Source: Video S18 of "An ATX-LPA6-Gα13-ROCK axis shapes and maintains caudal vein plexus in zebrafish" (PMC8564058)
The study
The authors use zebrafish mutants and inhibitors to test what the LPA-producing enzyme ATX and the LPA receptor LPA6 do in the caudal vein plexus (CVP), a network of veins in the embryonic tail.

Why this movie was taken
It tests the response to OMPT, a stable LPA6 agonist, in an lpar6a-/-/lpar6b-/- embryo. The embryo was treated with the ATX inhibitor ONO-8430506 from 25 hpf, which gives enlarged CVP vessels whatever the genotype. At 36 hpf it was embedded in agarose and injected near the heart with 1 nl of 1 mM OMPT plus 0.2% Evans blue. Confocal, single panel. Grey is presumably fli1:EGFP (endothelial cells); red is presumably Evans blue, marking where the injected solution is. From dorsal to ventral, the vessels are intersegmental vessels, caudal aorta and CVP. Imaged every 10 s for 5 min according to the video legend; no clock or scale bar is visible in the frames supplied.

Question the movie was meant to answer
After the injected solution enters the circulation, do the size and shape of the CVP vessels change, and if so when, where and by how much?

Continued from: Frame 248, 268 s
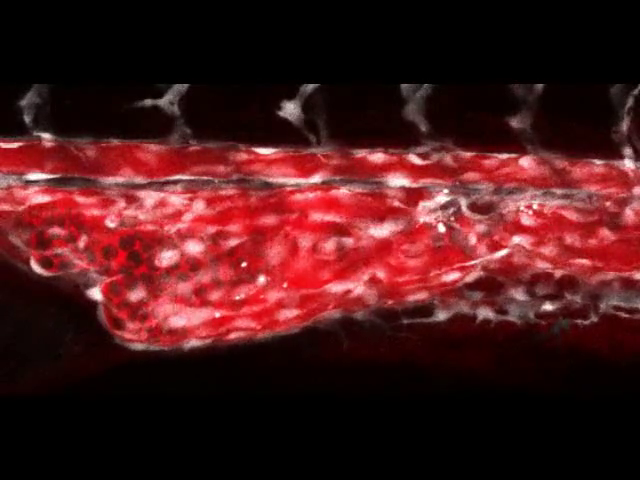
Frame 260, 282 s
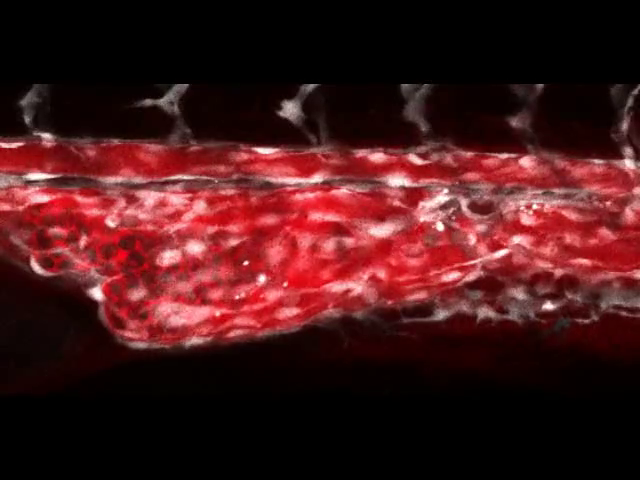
The narrowing continues but begins to slow. The sac's ventral edge rises by just under 1% of its depth, a loss of about 14–15% overall, and the small bright bodies inside it shift dorsally with it. A movement that tapers off as the wall becomes less stretched fits elastic recoil at falling pressure, although a weakening contraction could taper in the same way. The aorta, still in place, gives no sign of a general shift.

The blood remains loosely arranged. Dark profiles between the large endothelial nucleus and the bright bodies, indistinct last time, become a little clearer again, while those in the headward pocket barely move. Erythrocytes there are probably lingering and shuffling rather than steadily packing. Evans blue also weakens slightly again in the aorta and sac, probably through dilution or bleaching, so some of the change may be contrast alone.

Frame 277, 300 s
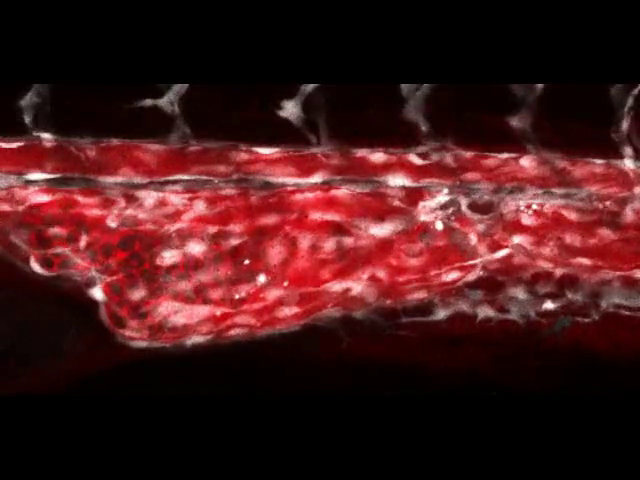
The vein ends the recording still wide but clearly shallower than it began. The sac has lost about 15% of its depth averaged along its length and 17% at its deepest point, and its rounded end has flattened and drawn tailward. The tailward vein has narrowed by roughly 15–20%. In this last stretch the wall moves by less than 1% of the sac's depth, so the narrowing is slowing. The small bright body near the floor lies about 20% closer to the central one than at the start, so the sac has flattened and not merely shifted.

Evans blue fades slightly again in the aorta and sac, probably through dilution or bleaching, while a very faint signal between the intersegmental vessels is at its highest; slight dye escape into the tissue is possible. Dark profiles between the large nucleus and the bright bodies look a little clearer, so erythrocytes probably still linger there, while those in the headward pocket barely move.

OMPT injection is therefore followed here by a slow, partial narrowing of the CVP without a brisk constriction. Loss of LPA6 could explain the missing fast response, but the movie does not show what drives the slow one, and LPA6-competent and vehicle-injected embryos are needed to judge both.

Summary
The aorta carries blood tailward and the CVP returns it. ATX-derived LPA acting through LPA6 normally helps to limit venous calibre, probably through Rho and actomyosin. Here ATX is inhibited, and the vein starts as a distended sac. Evans blue fills the aorta at 0 s, moves headward through the CVP and fills most of the sac by 73 s. By about 124 s dark profiles, probably erythrocytes, nearly stall at the headward end, and from about 180 s they extend into the sac. The vein narrows slowly, tailward first and then in the sac. Dye weakens clearly in the aorta and tailward vein from about 210–220 s and in the tailward sac from about 250 s, so less dyed blood is probably still arriving.

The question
Yes, slowly and partly. Against a fixed aorta, the sac's mean depth is unchanged through 86 s, then falls by about 0.5% at 124 s, 4% at 170 s, 10% at 235 s and 15% at 300 s (17% at its deepest point). The rounded end flattens and draws tailward. The tailward vein, exposed first, leads: about 5% shallower by 124 s and 15% by 235 s. A body near the sac's floor comes about 20% closer to a central one, so this is not simple tissue translation, and branching looks broadly preserved. The aorta keeps its width.

The neighbouring movie before this one in file order, also an injection into an enlarged CVP, behaves differently: its sac loses about half its depth in a rapid collapse. Others in the series show either a similar rapid collapse or a slow narrowing like this one, and one shows no clear narrowing. If the faster cases are receptor-competent, what is missing here is the fast, large constriction, as expected without LPA6. Their genotypes and injectates are not labelled in the files, so that pairing is an inference.

The cause of the slow narrowing is not shown. Falling pressure, relaxation after mounting or another receptor could explain it: LPA4 also couples to G12/13 (PMC12948439), and OMPT is also an LPA3 agonist (PMC12071260). Lpar6 mutants given vehicle are the needed control. Times assume a 5 min movie; the file holds 47 scans, so at 10 s each it would last nearly 8 min and rates would be lower.

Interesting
1. Headward erythrocytes nearly stall before the sac has narrowed by more than about 1%, while dye still reaches the plasma between them; crowding then grows as the sac flattens. Weak flow could lower pressure and let the wall recoil, or narrowing could crowd the cells. I am confident of the order at the headward end, not of the cause. Fast imaging of gata1-labelled cells and heartbeat, or stopping the heart without OMPT, would test this.

2. Intersegmental vessels show no dye above the tissue around them through 300 s, beside a filled aorta. They may lack open lumens or flow. I am fairly sure of the missing signal, not the reason. Microangiography with a junction or lumen marker would tell, with and without ATX inhibition.

3. Two faint hazes behave differently. The one ventral to the tailward plexus appears within the first minute, peaks near 130–160 s and then falls as luminal dye falls, as scattered light would. The one between the intersegmental vessels rises to the end although the aorta fades, and the one ventral to the headward veins rises late. Slow dye leakage could explain these, but display settings are unknown, so confidence is low to moderate. Calibrated intensities and co-injected small and large dextrans would separate these.

